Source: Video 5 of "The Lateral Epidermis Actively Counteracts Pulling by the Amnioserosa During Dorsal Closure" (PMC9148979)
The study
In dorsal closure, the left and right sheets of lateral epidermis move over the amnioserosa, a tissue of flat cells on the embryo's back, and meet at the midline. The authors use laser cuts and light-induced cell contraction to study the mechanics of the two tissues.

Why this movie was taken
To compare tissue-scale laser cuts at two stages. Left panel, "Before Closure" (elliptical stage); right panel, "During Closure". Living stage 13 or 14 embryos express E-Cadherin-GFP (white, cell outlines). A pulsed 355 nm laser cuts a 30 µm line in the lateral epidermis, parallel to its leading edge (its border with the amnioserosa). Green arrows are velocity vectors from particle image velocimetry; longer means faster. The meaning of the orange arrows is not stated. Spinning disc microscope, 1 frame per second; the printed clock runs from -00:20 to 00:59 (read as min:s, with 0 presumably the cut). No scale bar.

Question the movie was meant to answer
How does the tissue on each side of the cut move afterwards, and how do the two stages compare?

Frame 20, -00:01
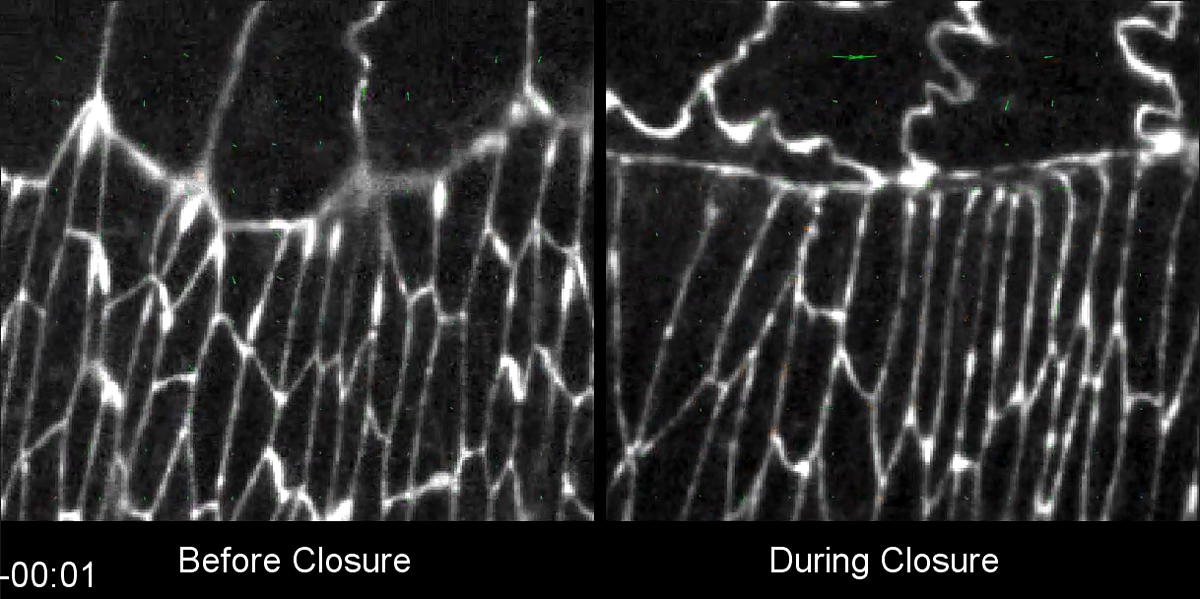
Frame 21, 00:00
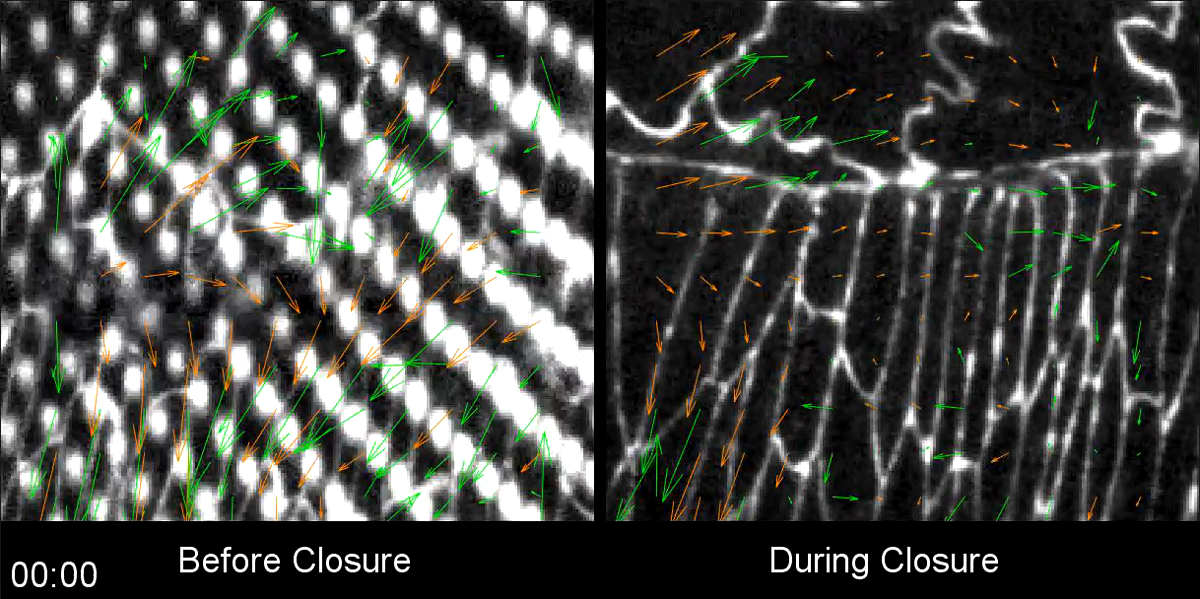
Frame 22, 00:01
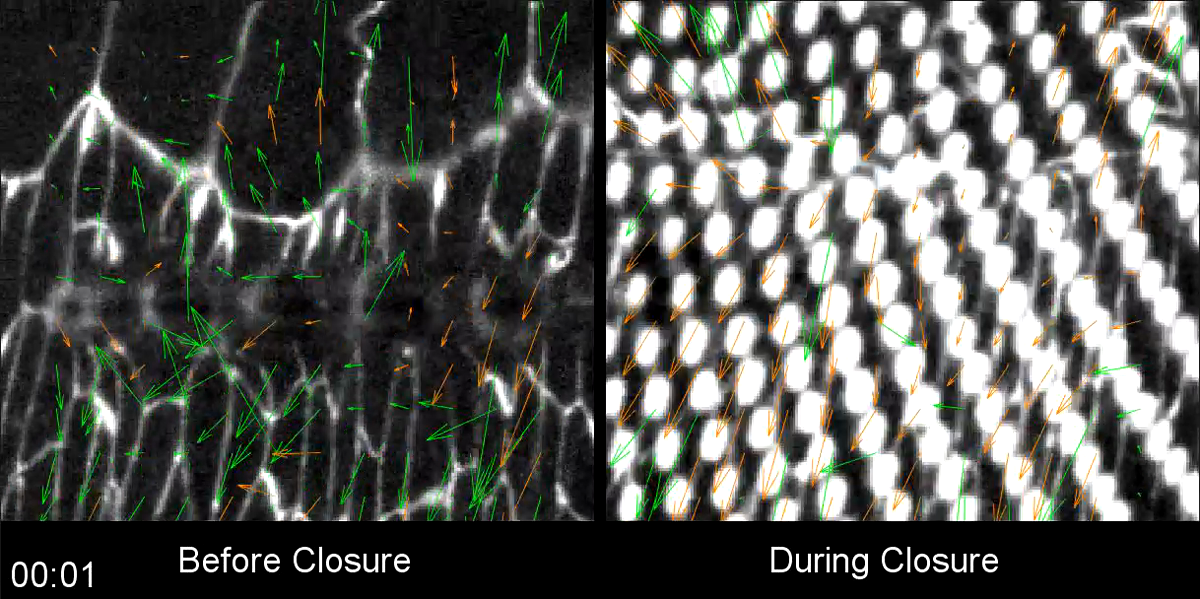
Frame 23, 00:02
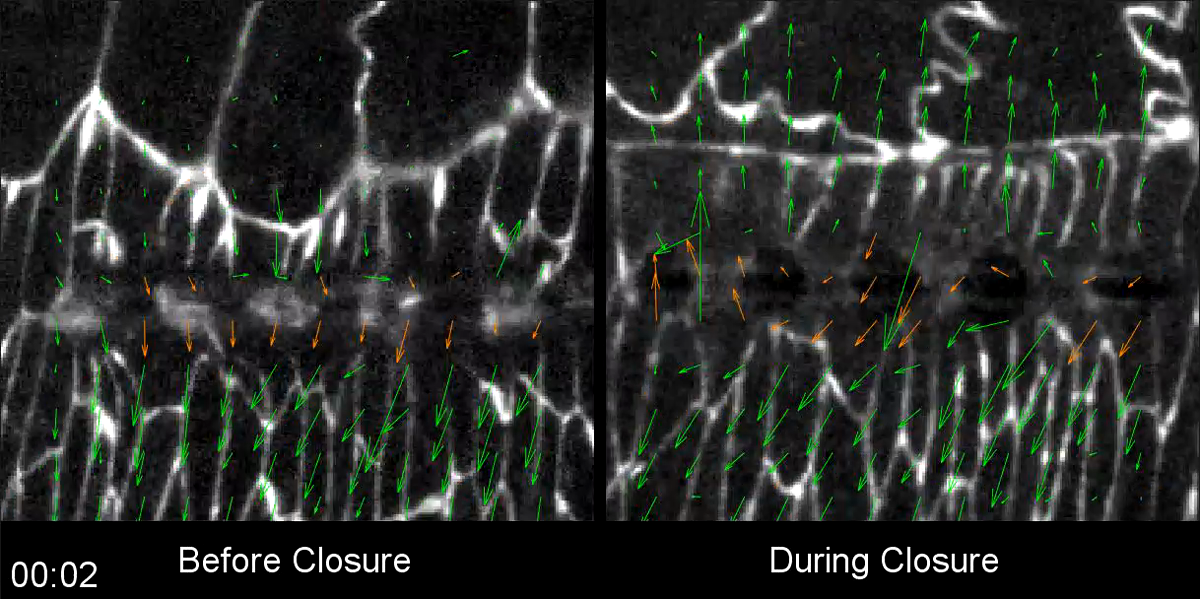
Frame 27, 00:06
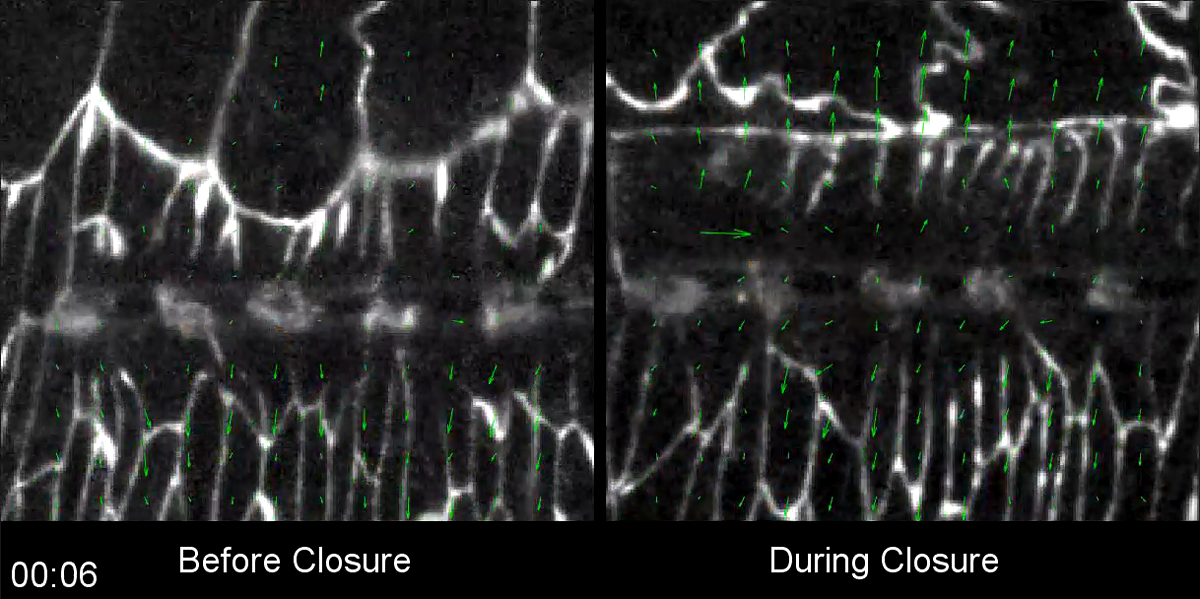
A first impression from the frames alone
The stage difference is almost entirely dorsal: similar ventral retraction, but the edge and amnioserosa yield far less before closure. Seen: ventral epidermis retracts by about the same amount at both stages, while the middle of the edge moves several times farther during closure, already in the first clear frame after each cut. Established: before the cut, tension across the line is equal on both sides, so unequal recoil reports unequal resistance (stiffness, drag or anchorage), not unequal pull. Inference: the amnioserosa or edge changes from a stiff, poorly shortening partner to one that can shorten readily, while the ventral epidermis changes little. The before-closure edge stops while its ventral side keeps creeping, which favours elastic restraint over drag alone.

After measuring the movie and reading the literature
Cut tissue's dorsal side moves little before closure
In one fly embryo per stage, the lower side of a laser cut springs back about equally, but the upper side springs back roughly 3 to 5 times less before closure; the paper already plots this imbalance, and the movie cannot show whether stiffness, drag or pulling force causes it.

What cannot be tested comes first: this movie holds one cut in one embryo per stage, no opened movie repeats it (0 of 2), and nothing in it measures force or stiffness. Cause is therefore inference.

In dorsal closure the epidermis and amnioserosa pull on each other. Cutting a line in the epidermis frees both sides. The flashes are one frame apart, so I aligned each panel to its own cut. Ventral tissue then follows nearly the same course: 21.0 vs 20.6 pixels at 1 s and 52.8 vs 52.3 at 8 s, before vs during closure. A distance-matched grid gives 10-15% more during closure at 5 s. Dorsally the stages separate: at 20 s, 6 of 6 edge points before closure moved 9-23 pixels and 5 of 5 during closure 67-88. Mark lengths match (499 and 509 pixels), and at matched edge distance the gap remains, 4 of 4 points against 5 of 5. Against its full size, the early embryo was sliding ventrally before the cut; if that continued, the ratio falls from 4.7 to 3.4 at 20 s and from 4.6 to 2.5 at 55 s.

The interpretation is half supported. Equal traction across an uncut line is sound mechanics, so unequal recoil reflects unequal yielding. But 'elastic, not drag' rests on the edge stopping, and its relaxation time is 18 or 43 s depending on drift. A stiff amnioserosa that later yields is opposed by published stiffness doubling and stress quadrupling through closure, and by induced contraction moving the elliptical-stage edge about 5 micrometres. Dorsoventral microtubules are a possible, untested strut. I favour a more contractile dorsal flank during closure, at 0.45. Against that, ventral recoil barely rises, phospho-myosin rises more in the epidermis, and the amnioserosa follows the edge equally at both stages.

The core result is published: Figure 5C plots about 3.7-fold toward the amnioserosa and 1.5-fold away, and the text reports the flip in asymmetry. The ventral side differs: significant in three pooled embryos, nearly absent here. The published stills match frame 24, 3 s after one cut and 2 s after the other, which favours the closure panel. Aligned, though, two of three ventral steps are still larger during closure, so timing is a caution, not an explanation. The frames behind Figure 5C are not stated in the Methods I read.

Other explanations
1. First reader: AS/edge stiff and poorly shortening before closure; 0.2. For: equal traction across an uncut line makes unequal recoil a statement about resistance; elliptical-stage AS microtubules are dorsoventral, later isotropic (Fig. 7F,G), a possible untested strut. Against: published AS stiffness rises through closure; at the elliptical stage three induced AS cells shrink to about half area and the edge moves about 5 um in 5 min (5 embryos, Fig. 2; Video 3), so the flank is not locked, though that is active contraction over minutes. The elastic-not-drag argument depends on drift (tau 18 or 43 s).
2. More viscous, slower early AS; 0.2. For: drift-corrected tau; published fluid-to-solid shift. Against: uncorrected taus match (18 vs 16 s).
3. Geometry or incomplete cut; 0.05. For: uncut cells beside the left end of the L marks, scalloped L edge. Against: mark length and edge distance match; a residual bridge would hold both sides, yet the ventral side moves freely.
4. Embryo or mounting variation as sole cause; 0.1. One embryo per stage here; against, Fig. 5C agrees in three per stage.
5. PIV/arrow artefact: excluded for the main result, since cell outlines were tracked with arrow colours suppressed.

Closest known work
PMC9148979 (source, opened): nearest; same experiment and same dorsal/ventral comparison. It differs in reading it as tension and in a significant pooled ventral increase. Left as new: only the time-aligned near-equality of ventral recoil in this one pair, and the timing caution.
PMC4656187 (opened, passages): AS stiffness doubles, apicomedial stress quadruples, tissue becomes more solid-like through closure; AS only, no epidermal cut; opposes 'stiff then compliant'.
PMC10775355 (opened, passages): AS junction recoil is non-monotonic through closure and linked to junction straightness; cuts within the AS.
PMC3997421 (opened, passages): AS recoil in actomyosin mutants; no before/during epidermal cut found.
PMC3174941 (listing only): AS tension and solidity under DRhoGEF2.
Saias 2015, Kiehart 2000 and Solon 2009 are cited by the source; my searches did not return them and I did not read them.

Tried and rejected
No repeated or spliced frames evident; saturation is confined to flash frames. Laser marks stay put, so stage motion does not explain recoil, but L tissue slides under them. Same-clock comparison was rejected because the cuts are one frame apart. Tracks that failed (search limits, field border, slack AS junctions after 3 s in R) were not used; ventral means after 20 s were dropped and the L ventral fit, which extrapolates, is not relied on. L edge values at 1-2 s wobble by 2-4 px because the template at (215,280) changes shape. AS co-movement was first taken as evidence for a contractile AS during closure; withdrawn, since it is equal before closure. Flank distance and mark length as cause: tested and not supported between stages. Video 3 is indirect evidence only; Video 6 has no cut.

